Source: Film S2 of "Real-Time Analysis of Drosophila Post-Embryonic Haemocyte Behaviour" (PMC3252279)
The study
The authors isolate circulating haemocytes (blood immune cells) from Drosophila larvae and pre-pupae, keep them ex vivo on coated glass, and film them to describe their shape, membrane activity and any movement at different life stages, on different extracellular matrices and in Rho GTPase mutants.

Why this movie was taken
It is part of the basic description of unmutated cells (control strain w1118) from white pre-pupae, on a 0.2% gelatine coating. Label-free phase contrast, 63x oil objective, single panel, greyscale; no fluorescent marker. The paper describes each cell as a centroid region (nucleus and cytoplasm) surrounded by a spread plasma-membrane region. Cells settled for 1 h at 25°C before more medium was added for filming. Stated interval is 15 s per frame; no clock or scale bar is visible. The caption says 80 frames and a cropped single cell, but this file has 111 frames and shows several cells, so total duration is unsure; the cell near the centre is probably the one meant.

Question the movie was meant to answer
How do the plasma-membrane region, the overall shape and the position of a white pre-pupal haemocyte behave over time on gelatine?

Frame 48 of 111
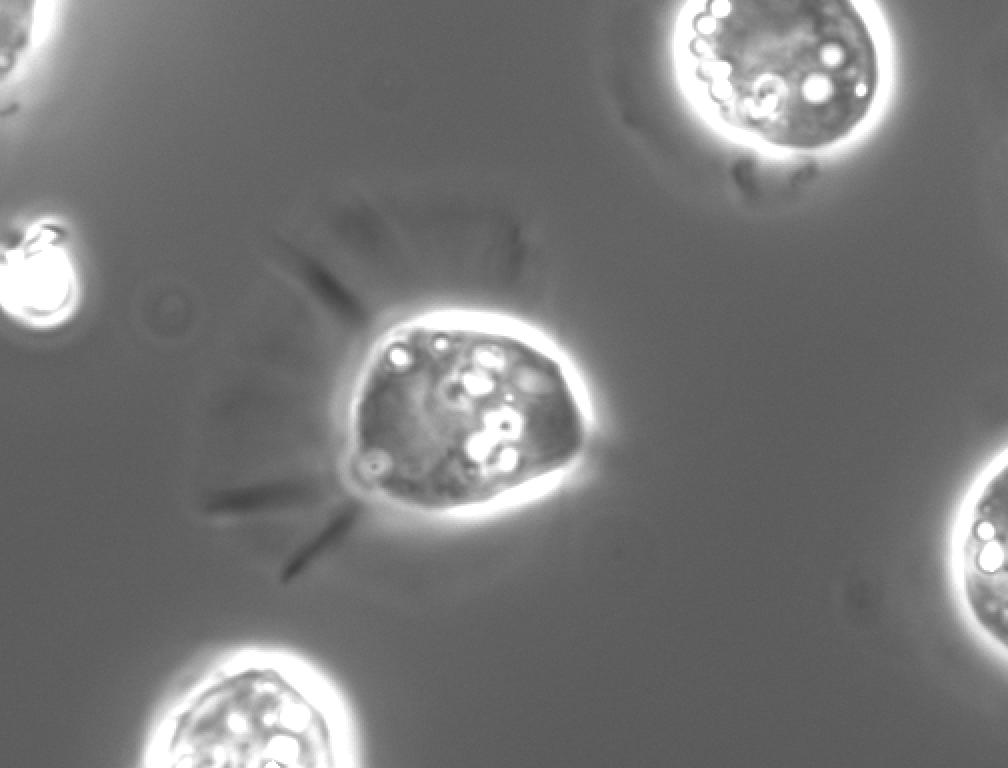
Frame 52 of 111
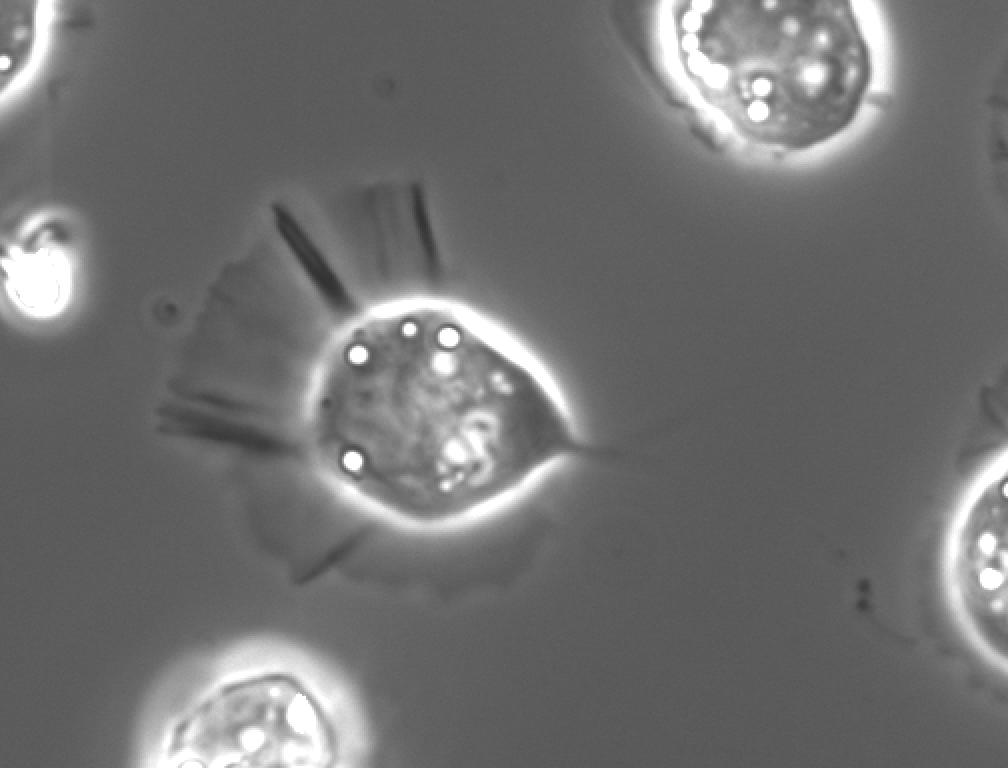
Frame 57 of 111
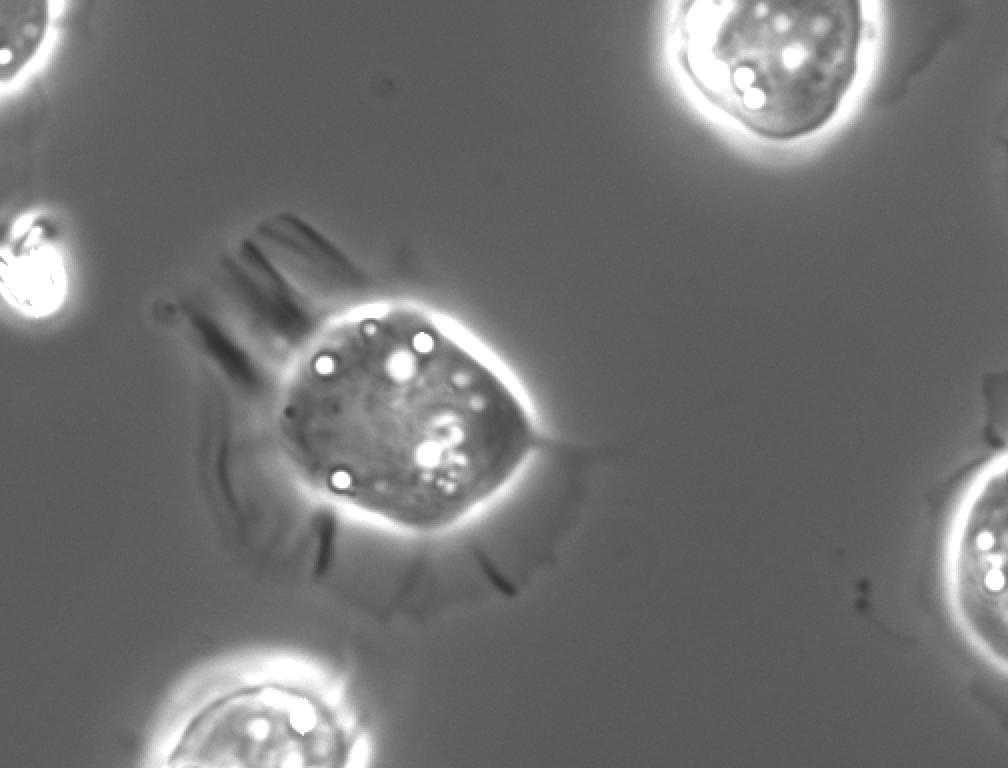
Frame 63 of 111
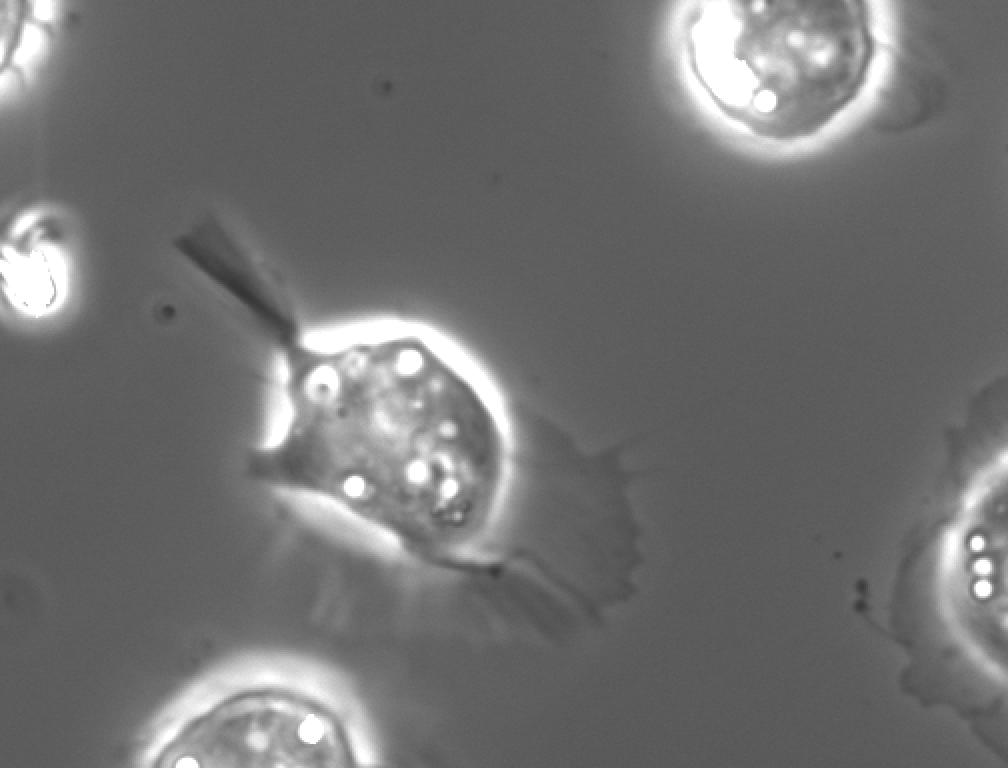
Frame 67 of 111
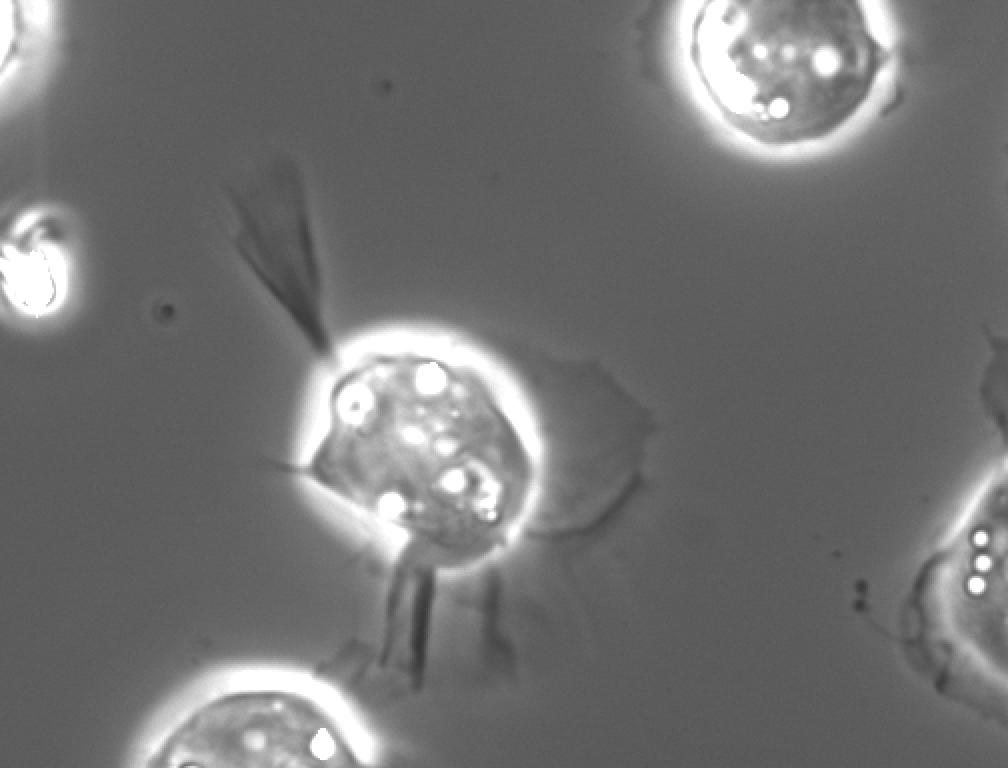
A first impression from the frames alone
The trailing thread borders a new sheet that becomes the next front. Seen: a fine thread extends from the pointed rear (52, 54, 57). A sheet spreads from the lower flank to that thread, and by frame 60 its upper boundary lies along it. The rear point then rounds off (63) and the body moves into this sheet (67). Established: retraction fibres keep adhesive contact with the substrate and can guide re-spreading in other cell types. Inference: the residue of one run may prime the next front, giving the cell a short spatial memory that confines it locally. The refocus at 52 and a possible recording gap at 63 weaken the timing, and the sheet may simply have spread to that side by chance.

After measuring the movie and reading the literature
Spreading cell skirt slows at a trailing thread
In one event in one fly blood cell, a membrane skirt already spreading sideways slowed where it met a thread at the cell's rear and later became the new front, but the skirt did not start at the thread and also paused where no such thread was seen.

The tests that the first reader's idea needs cannot be run here: enrichment of new fronts at many fibres, adhesion markers, and cutting fibres before a reversal. The tests that could be run came out against it or left it open.

What was seen is real, but it is one event in one cell. A white pre-pupal haemocyte trails a pointed rear with faint threads. A sheet comes to lie along a thread, and after frame 63 the body moves down and then right, in the sheet's direction. That the thread is a retraction fibre fixed to the substrate is inferred; its contrast is very low.

The sheet does not begin at the thread. At frame 52 it already covers the lower side and ends about 30 degrees short. It advances about 8 degrees per frame until frame 56, reaches the thread and slows to about 1.4. Measured about a fixed point the change is smaller, about 5 to 1, because the body was moving too; in 6 of 15 alternative settings the detector lost the last frame. Outward growth occurs all along the sheet, though it is somewhat larger near the thread.

Nor is the slowing special to the thread. The same detector shows the flank pausing at about four other times and places in this cell, with no rear fibre identified there. Sideways spreading also reverses: in frames 1-15 the lower sheet shifts clockwise, so this is not a steady rotation.

Of four thread episodes in this cell, one fits the priming idea, one goes against it (frames 10-16) and two are unclear (frames 76-85 and 88-96). None of five other films gave a clear repeat; S1 holds one weak look-alike, and S3-S6 were only screened. The crossing of the thread coincides with a recording jump at frame 63, so a separate new sheet cannot be excluded.

The best reading is an ordinary sideways extension of an existing sheet that meets the rear thread on its way. Cause of the slowing and of the turn is untested.

The paper shows this turn in Figure 3A-B and describes redistribution of front and rear during turns, without threads or memory. Figure 1's radial kymographs cannot show sideways spread. Respreading along retraction fibres, footprint memory and lateral membrane waves are known elsewhere. What is new is only a single, non-specific example in a haemocyte.

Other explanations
1. Fibre primes the next front and gives spatial memory. For: sheet edge on the thread, body then moves that way, slightly more outward growth near it. Against: sheet predates contact. Two other fibre episodes in this cell do not show it: rear point with thread at f10-16 is followed by thin ruffles there and a broad sheet at the left from about f38; threads at about 70 and 15 deg at f88-96 are followed, across a jump, by out-of-focus ruffles on that side while the body drifts left (ambiguous). At f76-85 sheet is present around a third thread at about 135 deg, but sheet lay on both sides, so order is not measurable. Hence 1 suggestive of 4 episodes, 1 against, 2 unclear. About 0.07.
2. Fibre acts as a temporary lateral barrier. For: slowing and straight edge at contact. Against: the same detector shows flank pauses elsewhere: 250-262 deg in f43-46 (out of focus), about 411-422 (51-62) in f67-71, 449-454 (89-94) in f72-75, 591 (231) in f84-86, with no rear fibre identified there, although other dark processes or detector limits could contribute. So pausing is not specific to the thread. About 0.12.
3. Taut pointed rear edge, rather than the fibre, limits spreading. Fits the same frames; cannot be separated from 2. Part of the main explanation.
4. Separate random new sheet or chance alignment, 0.13. 
5. Focus or splice artefact for the alignment, 0.03; it does affect the crossing.

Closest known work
Nearest opened: PMC7614879 (passages): retraction fibres guide daughter-cell respreading after mitosis. Same: sheet spreading at retraction fibres. Differs: division, human cells, tested.
PMC8257581 (passages): long-lived footprints reverse polarity and bias cells to visited ground. Same: the memory idea. Differs: tested with conditioned substrates and many tracks.
PMC3914813 (passages): reviews lateral waves around the circumference of spreading cells (citing Doebereiner 2006, not opened). Same: sideways travel. Differs: no fibre.
PMC4167701 (abstract opening only): filopodial adhesions mature as lamellipodia pass. 
Left as new: only a single description of a haemocyte sheet edge slowing along a rear thread.

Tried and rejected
First segmentation lost the cell at f53-64 (replaced in 14). Two flank detectors failed on the phase halo. Rim detector followed the sheet in f52-62 but not reliably later or in S1. Rejected: sheet starting at the thread; steady one-way circulation (clockwise in f1-15); slowing specific to the thread (pauses elsewhere). Not possible here: enrichment over many fibres, adhesion markers, fibre cutting, memory test.

